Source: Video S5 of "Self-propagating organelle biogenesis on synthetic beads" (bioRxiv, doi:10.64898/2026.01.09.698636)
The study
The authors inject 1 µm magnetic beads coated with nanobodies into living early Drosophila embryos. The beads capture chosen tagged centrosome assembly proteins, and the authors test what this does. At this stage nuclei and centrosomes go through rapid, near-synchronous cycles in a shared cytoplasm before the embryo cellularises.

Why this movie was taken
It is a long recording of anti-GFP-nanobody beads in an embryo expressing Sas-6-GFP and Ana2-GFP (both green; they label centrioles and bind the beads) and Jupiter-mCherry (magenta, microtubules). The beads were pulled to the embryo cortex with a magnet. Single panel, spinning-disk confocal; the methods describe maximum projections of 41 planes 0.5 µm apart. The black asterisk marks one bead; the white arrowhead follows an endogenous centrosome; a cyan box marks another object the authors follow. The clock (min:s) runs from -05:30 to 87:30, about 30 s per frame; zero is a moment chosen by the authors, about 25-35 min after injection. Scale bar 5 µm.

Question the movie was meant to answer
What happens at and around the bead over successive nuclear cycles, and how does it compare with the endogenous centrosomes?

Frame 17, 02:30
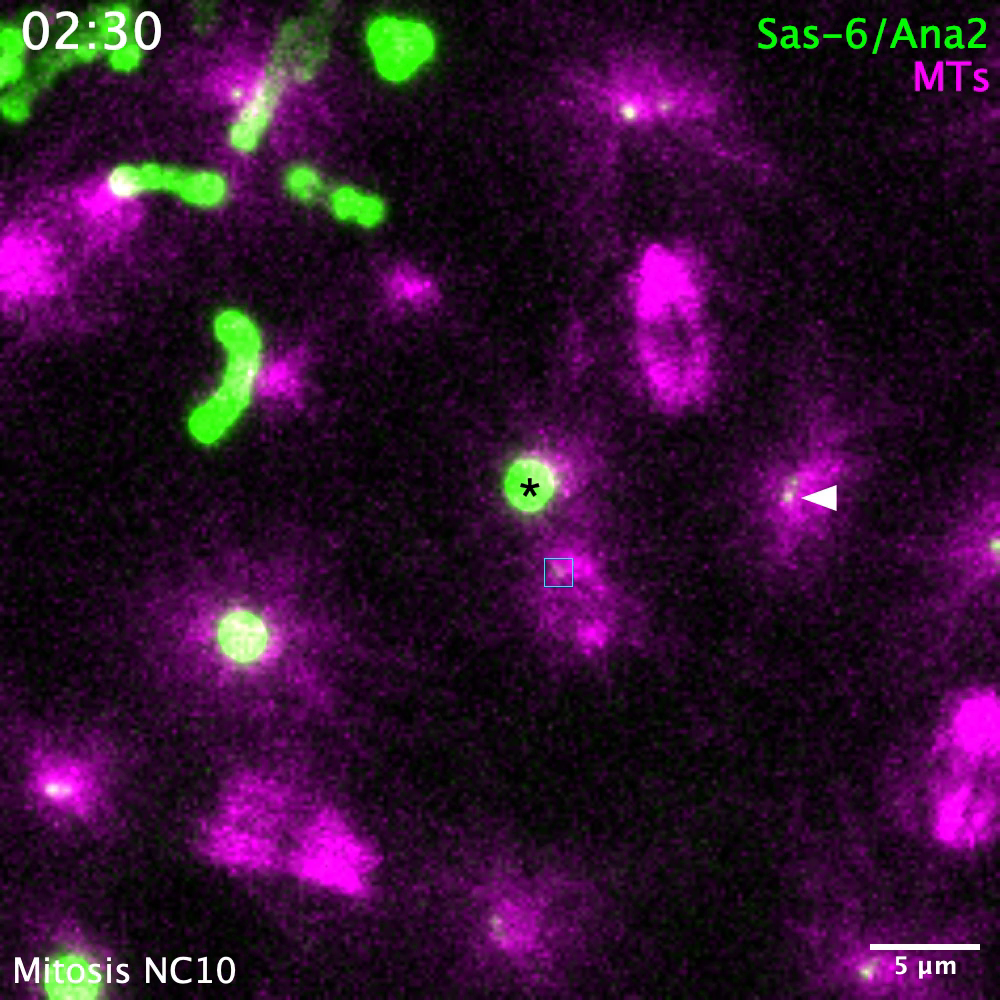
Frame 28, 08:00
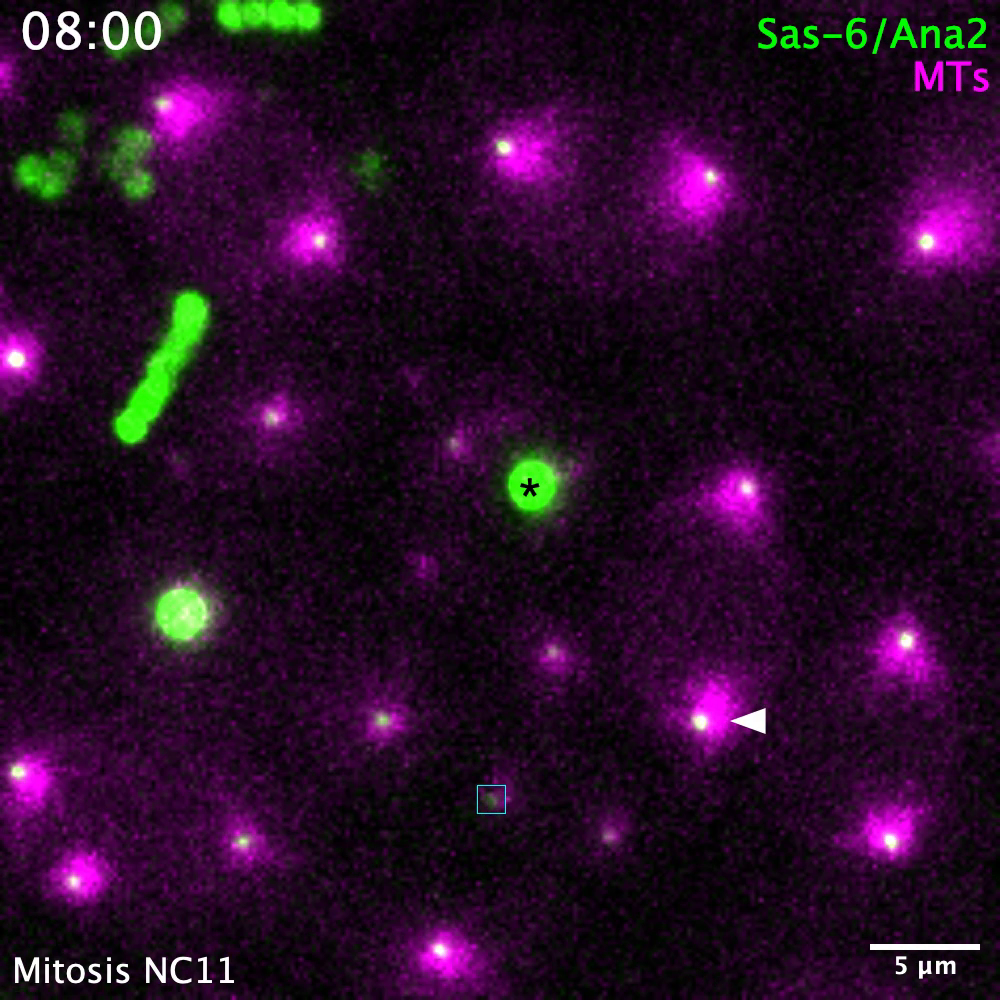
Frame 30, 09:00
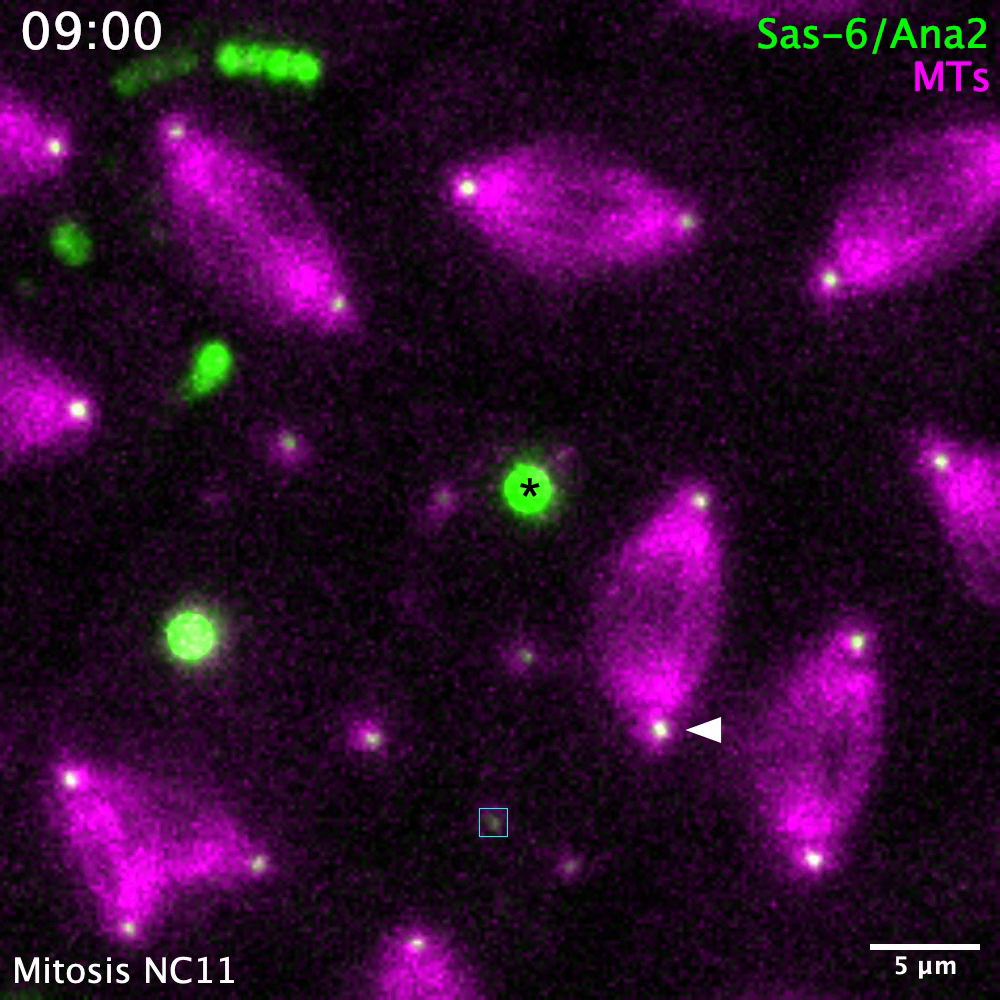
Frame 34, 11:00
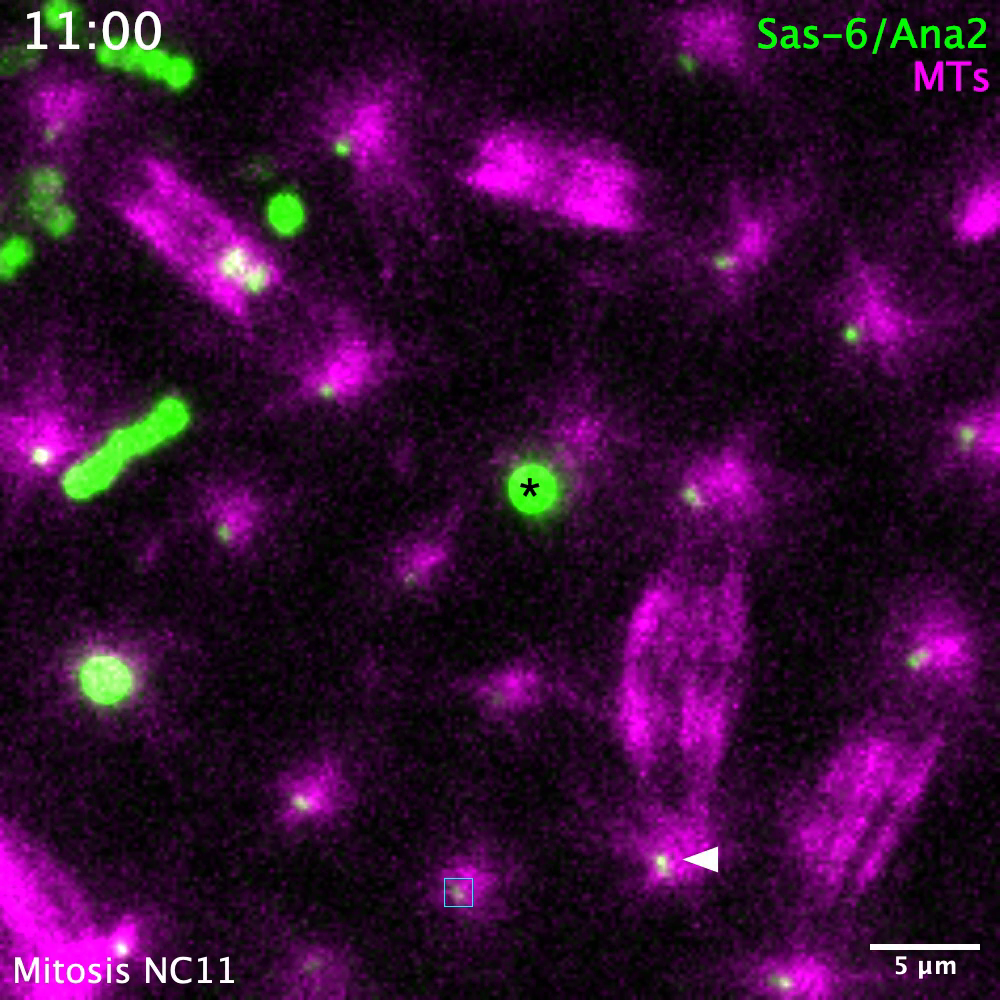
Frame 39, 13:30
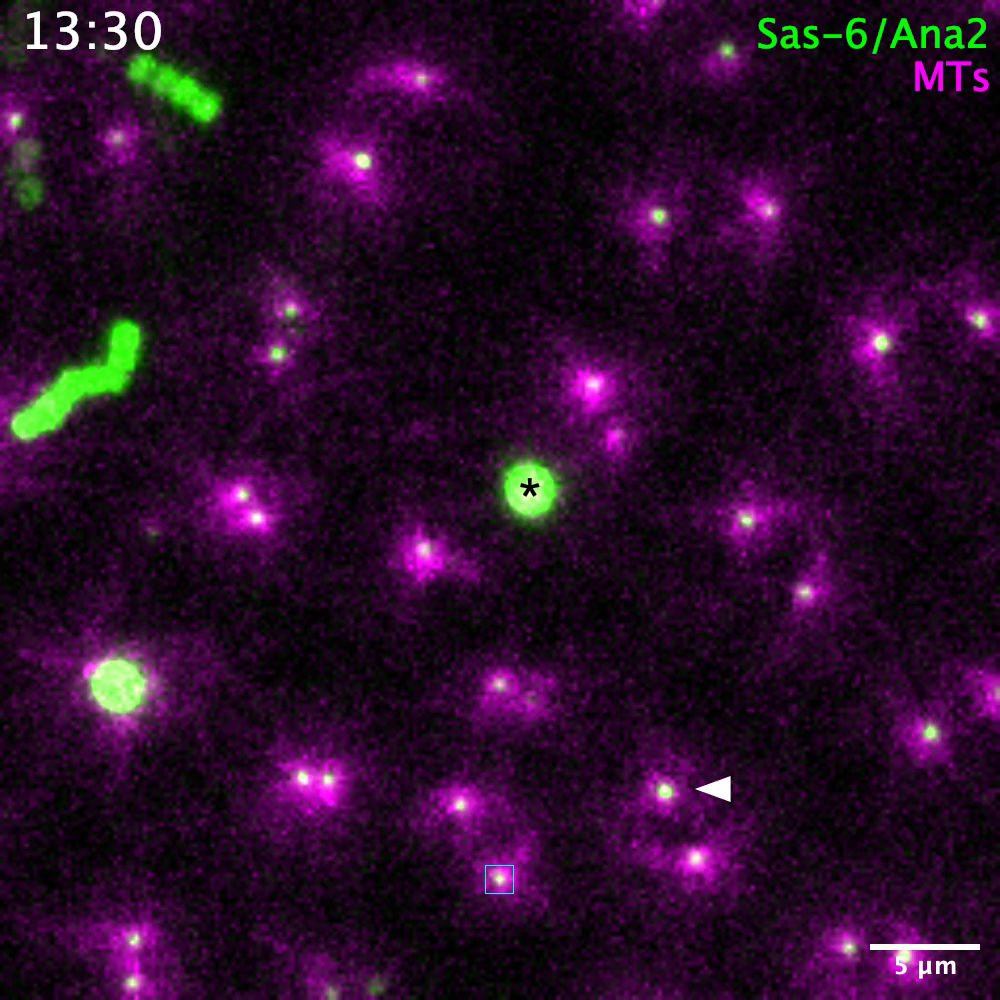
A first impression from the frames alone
A diffuse microtubule halo on one bead resolves into several discrete centriole-like bodies, in successive cycles. The bead has a broad, fairly even Jupiter halo at 02:30 and again at 13:30. Shortly afterwards the halo is replaced by separate Sas-6/Ana2 dots with their own asters: two by 05:00 and three spaced around the bead at 15:30. After the second release the halo is largely gone and the bead looks less Jupiter-rich. This looks like distributed nucleating material condensing into, or being carried off by, several discrete organisers timed to mitotic exit and early interphase. One bead giving several bodies per round exceeds the one-daughter-per-mother rule and argues against one captured centriole, though several captured or nearby bodies are not excluded because bead glare hides the surface.

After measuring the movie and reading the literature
One bead buds several centrosome-like bodies each cycle
A protein-coated bead in a fly embryo sheds two and then three small centrosome-like bodies in successive division cycles, behaviour the source paper already describes and explains by several Plk4 spots on each bead.

What failed first. The claim that the halo turns into bodies is not supported. In round 1 the bead's microtubule ring stayed at 120-127 for about two minutes after two bodies had left, then fell with the neighbouring bead and free asters. In round 2 it did drop early (122 to 80 in one minute, weakest sector 42 to 14), so the result is 1 of 2 rounds. Across S5, S4 and S6 such a drop came ahead of steady free asters in 8 of 11 bead-rounds with a usable reference, but 3 of 3 tracked beads in the Plk4-RNAi movie also lost ring signal in interphase with no bodies leaving. Those are unmatched display values, so carry-off of bead material stays open and unproven.

What is seen. On one unmarked bead, two bodies appear at the rim at 03:30-04:30 and move out; one cycle later three appear by 14:00, two move away and one stays close. None was seen approaching. One of the first two later forms a pair and the other a third spindle pole. In S4 and S6, 4 of 4 beads viewed closely released at least two bodies in a round. Only the S5 bead clearly did so in both rounds; the S4 and S6 asterisk beads showed one clear body in their second.

Explanation. I put 90% on the authors' account: several separate assembly sites on a large bead, each seeding a centrosome-like particle that detaches around mitotic exit. Without Plk4, halos still spread and tighten but no bodies leave, so making microtubules and making bodies are separable. Asl beads show several Plk4 dots that fade and return. Plk4 and PCM are not imaged in this movie, so the cause on this bead is inferred. Capture of centrioles is unlikely but not excluded, because glare and projection hide the surface.

The first reader was right that this exceeds one daughter per mother and argues against one captured centriole; the condensing-halo idea is the weak part.

Novelty. None for the main finding. The paper says beads usually make multiple particles, counts 0-4 per 1 µm Ana1 bead in a cycle, shows several from one bead, reports a second round in the Video S4 legend and draws several foci per bead. PLK4 theory anticipates multiple foci (PMC10659181). Unsaturated imaging of a PCM marker aligned to release, with matched Plk4-depleted beads, would settle the halo question.

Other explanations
(1) Diffuse halo material condenses into the organisers: about 5%. For: halo precedes dots; ring loss in round 2. Against: ring persists after round-1 release; halo tightening occurs without bodies under Plk4 RNAi. No PCM marker, so not excluded.
(2) Captured or passing centrioles: about 4%. For: glare and projection could hide a captured or deep centriole. Against: none seen approaching, several bodies per round on 5 of 5 beads viewed, none released under Plk4 RNAi although some centrosomes remain.
(3) One CLiP splitting before it leaves: about 1%. Against: well-separated exit positions (-118 and -21 degrees; 127, -78 and -6 degrees).
(4) Display or bleed-through artefact: under 1% for the dots, which last minutes, carry both colours and later pair or make a pole. For ring values, display compression and saturation remain a real concern.

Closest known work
Nearest: the source preprint 10.64898/2026.01.09.698636 (opened): same bead type and event, with counts and mechanism; nothing is left as new except the unproven halo loss at release.
PMC10659181 (opened, passages): Turing model in which PLK4 forms several foci on one surface; theory, multiple foci from PLK4 overexpression, no beads.
PMC7328145 (opened, passages): Sas-6/Ana2 particles in fly eggs/embryos nucleate microtubules and form poles; they do not need Plk4 and are not centrioles.
PMC1885955 (opened, passages): overexpressed Sas-6, Sas-4 or Sak/Plk4 gives extra or de novo centriole-like bodies; no bead.
PMC6210342 (not opened; search summary): deuterosomes organise multiple centrioles in multiciliated cells, a natural analogue.

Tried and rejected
Condensation of halo into dots: not supported. Dots arriving from elsewhere: none found within 125 px of the bead before release; the only far detection (5.7 µm, -01:00 and -00:30) lies towards the inert bead cluster above. The detector also reports faint rim residuals at 1.2-1.3 µm, which I did not count. Correction: my earlier report assigned the ring values 104 to 68 in S4 to the asterisk bead; they belong to the bead above it, and the asterisk bead's are 98 to 66. S15 ring tracks are partly affected by attached spindles and movement. Later rounds of the S5 bead were not counted because it sits at the frame edge among many dots.

